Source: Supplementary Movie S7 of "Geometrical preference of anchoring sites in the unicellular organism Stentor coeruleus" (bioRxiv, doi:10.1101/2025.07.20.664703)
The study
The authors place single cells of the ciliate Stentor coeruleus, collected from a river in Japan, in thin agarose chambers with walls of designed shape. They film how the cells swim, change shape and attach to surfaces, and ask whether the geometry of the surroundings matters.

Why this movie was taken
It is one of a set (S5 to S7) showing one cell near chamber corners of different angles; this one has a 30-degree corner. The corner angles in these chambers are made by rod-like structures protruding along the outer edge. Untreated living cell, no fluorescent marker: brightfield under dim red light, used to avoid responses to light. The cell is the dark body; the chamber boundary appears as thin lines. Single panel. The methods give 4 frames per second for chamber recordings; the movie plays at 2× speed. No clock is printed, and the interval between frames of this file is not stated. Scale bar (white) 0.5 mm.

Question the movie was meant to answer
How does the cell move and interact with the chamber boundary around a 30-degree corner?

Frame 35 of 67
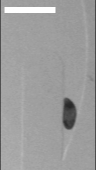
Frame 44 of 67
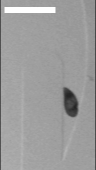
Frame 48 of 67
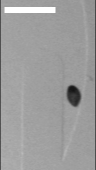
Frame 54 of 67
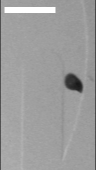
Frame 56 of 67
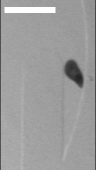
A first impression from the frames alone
A stretched-out back-up, turn and go-forward sequence, with a very slow, steady reverse phase. Seen: the cell stalls about 0.2 mm from the apex. It backs out at about 0.01 mm per frame for some 15 frames, speeds up to about 0.03 mm per frame near frames 44-48, turns around, then leaves anterior first at about 0.1 mm per frame. Known: the classic ciliate avoiding reaction has the same order (back up, turn, swim forward) but is usually brief, and Paramecium in a dead end shows prolonged backward swimming (PMC4052044). Inference: this may be one avoiding reaction with a greatly lengthened reverse phase. The reverse speed stays nearly constant while the wedge widens around the cell, so wall drag alone does not explain the slowness easily. Weak or partly reversed beating, or only some ciliary rows reversing, would fit better. The jump in speed comes just before the tail lifts off the rod, so release from friction remains possible.

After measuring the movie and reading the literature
Wedged Stentor backs slowly out of tight corner
One Stentor cell that swam into a narrow corner stopped, slid out tail-first at about a tenth of its later exit speed for 4 to 5 seconds while touching both walls, then turned and swam off: a known kind of ciliate retreat, whose slowness could come from the tight fit, from weak reversed beating, or both.

A Stentor swims head-first along a rod into a 30-degree corner, slows, stops about 0.21 mm short of the apex, slides out tail-first, pivots and leaves head-first. The first reader's description holds for this one visit. At 10 um per pixel and 0.25 s per frame the retreat lasts 4.75 s and covers 0.27 mm; frames 30-40 run at 11.1 +/- 0.7 um per frame. Speed climbs gradually to 30 by frame 46 and the exit peaks at 113.

Why it is slow is not settled, and the test that could have settled it came out weak. The cell touches both walls throughout the reverse, until frame 47, so the wedge does not simply open around a freed cell. But contact does not clearly set the speed. Over the whole reverse the raw correlation is about -0.7; after detrending the rod mostly stays negative while the outer wall turns positive, and in the constant-speed stretch there is no relation although total contact falls by about a fifth. At equal contact reverse is 0.55-0.76 of entry speed in frames 35-44 but faster than entry near the deepest point. In Movie S10 another cell backs out of a 30-degree corner up to nine times faster, though it lies along one wall with room on the rod side.

I therefore hold the class firmly and the cause loosely. The order of events, and speed that is sustained and then rises after the cell regains its free width, fit an avoiding reaction with active reversed beating (about 80%). Tight fit plus somewhat weaker reversed thrust is my best guess for the slowness (about 50%); mainly weak or partial reversal remains a real rival (about 30%). Cilia and calcium are unseen.

The sequence recurs in 2 of 5 other movies opened, S10 and, at the pixel limit, S9; it is absent in S5, S6 and S11. A retreat this long recurs in none. It is not exceptional for ciliates: Paramecium in a dead-end capillary makes ordinary reversals of 2-10 s, and Tetrahymena squeezed in a wedge also slows.

The source paper pictures this event (Fig. S9C), finds backward swimming per area highest at 30 degrees (Fig. S3), plots speeds of this order near the tip (Fig. 6B), and attributes slowing to wall contact and reversal to calcium influx. Reverse speed, duration and the inward-outward difference are not given in what I read. Comparing entry and exit speed at matched contact over the authors' many visits would decide.

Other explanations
1. Weakened or partial ciliary reversal as the MAIN cause of slowness (first reader): about 30%. For: steady speed while total contact fell by about a fifth; reverse slower than entry at equal contact in frames 35-44; much faster reverse in S10. Against: speed rises in frames 41-46 as rod contact falls from 25 to 10 rows, though a ramp in thrust would look the same. The S10 reverse/forward ratio of 0.44 (103 against about 235 um/frame) is from another cell, not matched for contact, so it cannot decide.
2. Passive elastic squeeze-out as the main drive: about 5%. For: cell is 34 px long and 13.3 wide when deepest, about 30 and 14.5 free; may help at the start. Against: sustained, then rising speed.
3. Pulling by the tail: about 5%. Against: the cell shortens while both ends move together.
4. Specially prolonged reversal like the long type in Paramecium (10-15 s, 3-4 mm): about 5%. Against: 4.75 s and 0.27 mm. For: about three times as long as S10.
5. Timing or drift artefact: below 1%.

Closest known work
Nearest: the source preprint 10.1101/2025.07.20.664703 (opened): same event pictured, same class counted. Left as new: reverse speed, duration and inward-outward difference, in one cell.
PMC4052044, Paramecium in a dead-end capillary (passages read): same backing out of a dead end; short type 2-10 s, 0.3-1 mm; long type 10-15 s, 3-4 mm. Our 4.75 s is inside the short type and 0.27 mm just below it. Differs: organism, no room to turn.
PMC5832702, Tetrahymena between inclined plates (passages read): compressed cells slow near the dead end with reduced ciliary frequency; some cells back out. Differs: compressed cells' trajectories in and out were symmetric; ours is asymmetric in speed.
PMC9663998, same group, Stentor at a crescent (passages read): cells go back and forth and sometimes swim backward before adhering.
PMC10206458 and PMC4541324: abstracts only, not opened.

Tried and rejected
Contact sets speed: not established; fails after detrending and inside frames 30-40. My earlier statement that the result held for all contact cutoffs is withdrawn: at the strictest setting (35, 1.0 px) rod contact in frames 30-40 spans 3-22 rows.
'The wedge widens around the cell, so drag is unlikely': not accepted as stated, because both walls stay touched, but not refuted either.
Geometry alone: does not fit; inward and outward speed curves separate above about 0.5 mm from the apex.
Elastic recoil as sole drive: does not fit.
Roll as a sign of reversed beating: internal pattern inverts side to side in frames 35-40 (+8 to -14), but a smaller inversion occurs on the way in (frames 14-18, +11 to -4), so it is not specific to reverse; vacuole or cytoplasm movement also possible.
Timing artefact: excluded.
S9: automatic anterior sign flipped (frames 8-9); raw displacements and pictures used.

